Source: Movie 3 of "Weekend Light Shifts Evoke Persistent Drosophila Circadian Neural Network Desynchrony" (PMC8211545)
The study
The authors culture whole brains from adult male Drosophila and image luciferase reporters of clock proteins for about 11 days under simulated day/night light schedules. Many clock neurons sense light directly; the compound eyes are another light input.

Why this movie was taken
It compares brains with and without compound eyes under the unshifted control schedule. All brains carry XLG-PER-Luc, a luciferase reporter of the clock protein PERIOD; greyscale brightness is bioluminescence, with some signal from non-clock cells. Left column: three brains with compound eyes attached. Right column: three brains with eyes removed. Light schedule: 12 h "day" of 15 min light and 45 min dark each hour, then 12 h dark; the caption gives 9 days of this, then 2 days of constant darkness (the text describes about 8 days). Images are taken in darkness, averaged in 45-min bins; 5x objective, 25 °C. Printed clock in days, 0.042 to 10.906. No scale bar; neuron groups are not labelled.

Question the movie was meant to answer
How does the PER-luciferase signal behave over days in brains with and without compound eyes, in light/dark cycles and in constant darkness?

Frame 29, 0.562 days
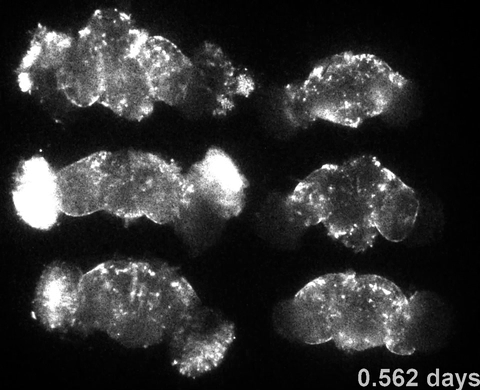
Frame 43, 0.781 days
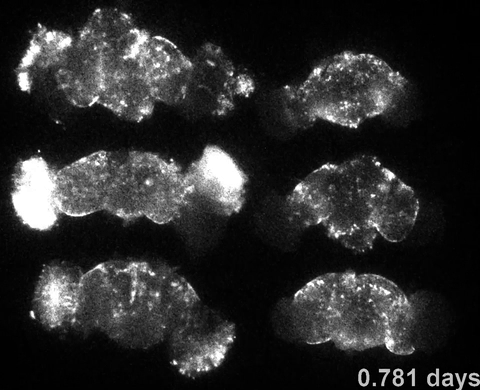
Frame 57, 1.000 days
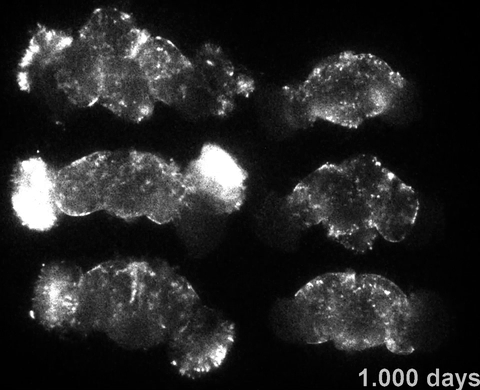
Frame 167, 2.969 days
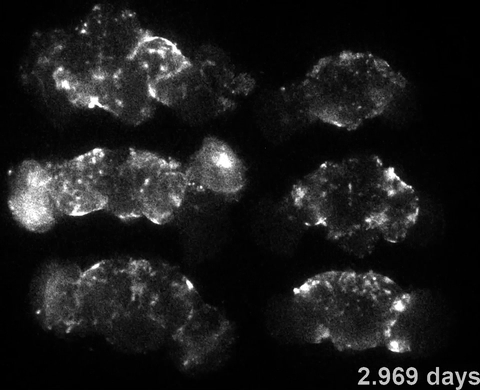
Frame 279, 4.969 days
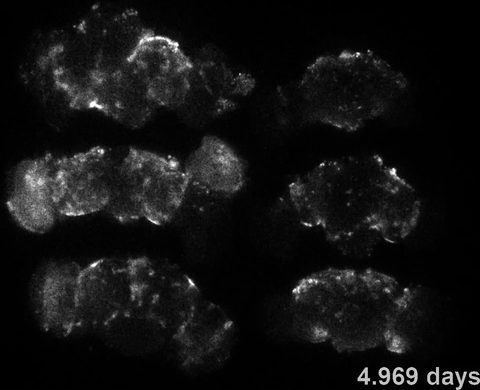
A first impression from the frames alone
A dawn-phased set of point-like cells may be hidden beneath a dusk-peaking diffuse signal. Frames: between about 2.6 and 2.94-2.97 days the eyes and pooled central signal fall, yet discrete points in the middle eyed brain become more distinct, and the top brain's lateral clusters look at least as bright. By 3.25-3.6 days the same tissue looks more diffuse. Established knowledge: PER staining in intact flies peaks around dawn. Inference: clock neurons may keep a near-normal late-night PER peak while a larger diffuse source, perhaps glia, crests near lights-off and dominates the pooled trace. That would help explain the apparently inverted PER phase in the summary. A falling background also raises the contrast of steady points, so this is a lead only.

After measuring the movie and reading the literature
Dawn dots: no lasting dawn-phased cell group found
In the two brains named, bright dots look clearer near simulated dawn mostly because the glow around them fades at night; measured against their surroundings, no dot kept a dawn-peaking rhythm across three successive two-day windows, though dim or brief dawn-peaking cells cannot be ruled out.

No label separates neurons from glia here, so the proposed cause cannot be tested directly. What can be tested is whether a point set crests near dawn, and no lasting one was found.

The sharpening near dawn is visible. In the two brains named, point contrast crests at clock phase 0.00 and 0.03; this holds in only 3 of 6 brains in the movie. The points do not brighten then: pooled point energy crests at 0.47 and 0.42, close to its background, and with smaller modulation. Points chosen at dawn of day 3, a choice that favours the claim, are nearly flat in the middle brain (n=39) and dimmer than at the previous dusk in the top brain (n=70). Only 4 of 39 and 4 of 70 exceed both dusks on two dawns.

Over days 2-8, 25 of 25 rhythmic points in eyed central tissue lie away from dawn, but these are 25 of 395 points, so most are unclassified. About 1 of 22,665 rhythmic pixels is dawn-phased. The code finds real late-night signals: 177 of 178 rhythmic TIM-Luc points. It recovers injected dawn points of moderate brightness in 14-15 of 15 cases and misses most dim ones.

Some results go the other way. On days 2-4, 22 of 96 rhythmic eyed points are dawn-phased, 10 of 28 in the middle brain, where unmodified sampled sites gave 0 of 40 false calls. Yet an even spread of phases would give more, only 1 of 221 keeps the phase into days 4-6 (1.2 expected), none keeps it through day 8, and point traces fit 31 h as often as 24 h (21 and 21), whereas background fits 24 h (142 and 9). Irregular wander is the simpler reading, but a brief early dawn phase in a few cells stays possible at about 10%. The paper's own neuron groups are less coherent early.

Movie 2 shows the same split between contrast (0.87) and points (0.35), with 1 of 114 rhythmic control points at dawn. Fig. 3, plotting this experiment, shows ROI crests midway between ticks and no dawn group. Fig. 7 places Movie 2 crests at lights-on, unlike its printed clock; the cause of that mismatch is untested.

Verdict: mainly a contrast effect of a falling background, of low interest.

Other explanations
1. Lasting dawn-phased clock neurons under a dusk-phased diffuse source such as glia: about 3%. For: dawn contrast crest; PER staining near dawn in vivo (established). Against: 25 of 25 long-window rhythmic eyed points away from dawn, 0 of 221 persisting, Fig. 3 ROI traces cresting midway between ticks. Dim cells escape the test.
2. A few points with a true dawn crest on days 2-4 only: about 10%. For: 10 of 28 in the middle brain, 12 of 50 in the top brain; 0 of 40 unmodified sampled sites gave a false dawn call; early incoherence in the paper and Fig. 10B phases spread by up to about 5 h on Friday. Against: 4/39 and 4/70 repeat on two dawns, persistence equals chance, off-period fits are as frequent.
3. Clipping: about 1-2%. In central tissue 1.3% of pixels are clipped at 2.45 and 0.5% at 2.95 in the middle brain, 1.1% and 1.0% in the top brain; too few to make the pattern, but it can bias the brightest points.
4. Movement or tracking jumps: explains some single traces, not pooled contrast cycles.

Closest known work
PMC8211545 (source, opened): same data; high non-clock PER background and ROI traces; no point versus glow comparison. PMC7382950 (opened; nearest independent study): PER-LUC in cultured brains at 30-60x, background-subtracted identified neurons, one of two example l-LNv failing the rhythm tests; same type of measurement, different reporter, no dawn set hidden under glow. PMC9662830 (opened, passages only): tissue-targeted luciferase in live flies, reporter-dependent phase. PMC5868474 and PMC5904279 (not opened, abstract openings only): PER in optic-lobe glia. What is left as new: nothing biological; only a caution about contrast in this movie.

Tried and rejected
Band-pass phase maps: dawn-coloured rims are the filter's negative lobes round dusk-phased spots. Region-summed energy as an exclusion test: insensitive to injections. A general 'contrast crests at dawn' rule: rejected, 3 of 6 brains. Short-window dawn points as a persistent set: rejected, 1 of 221 over two windows, 1.2 expected.

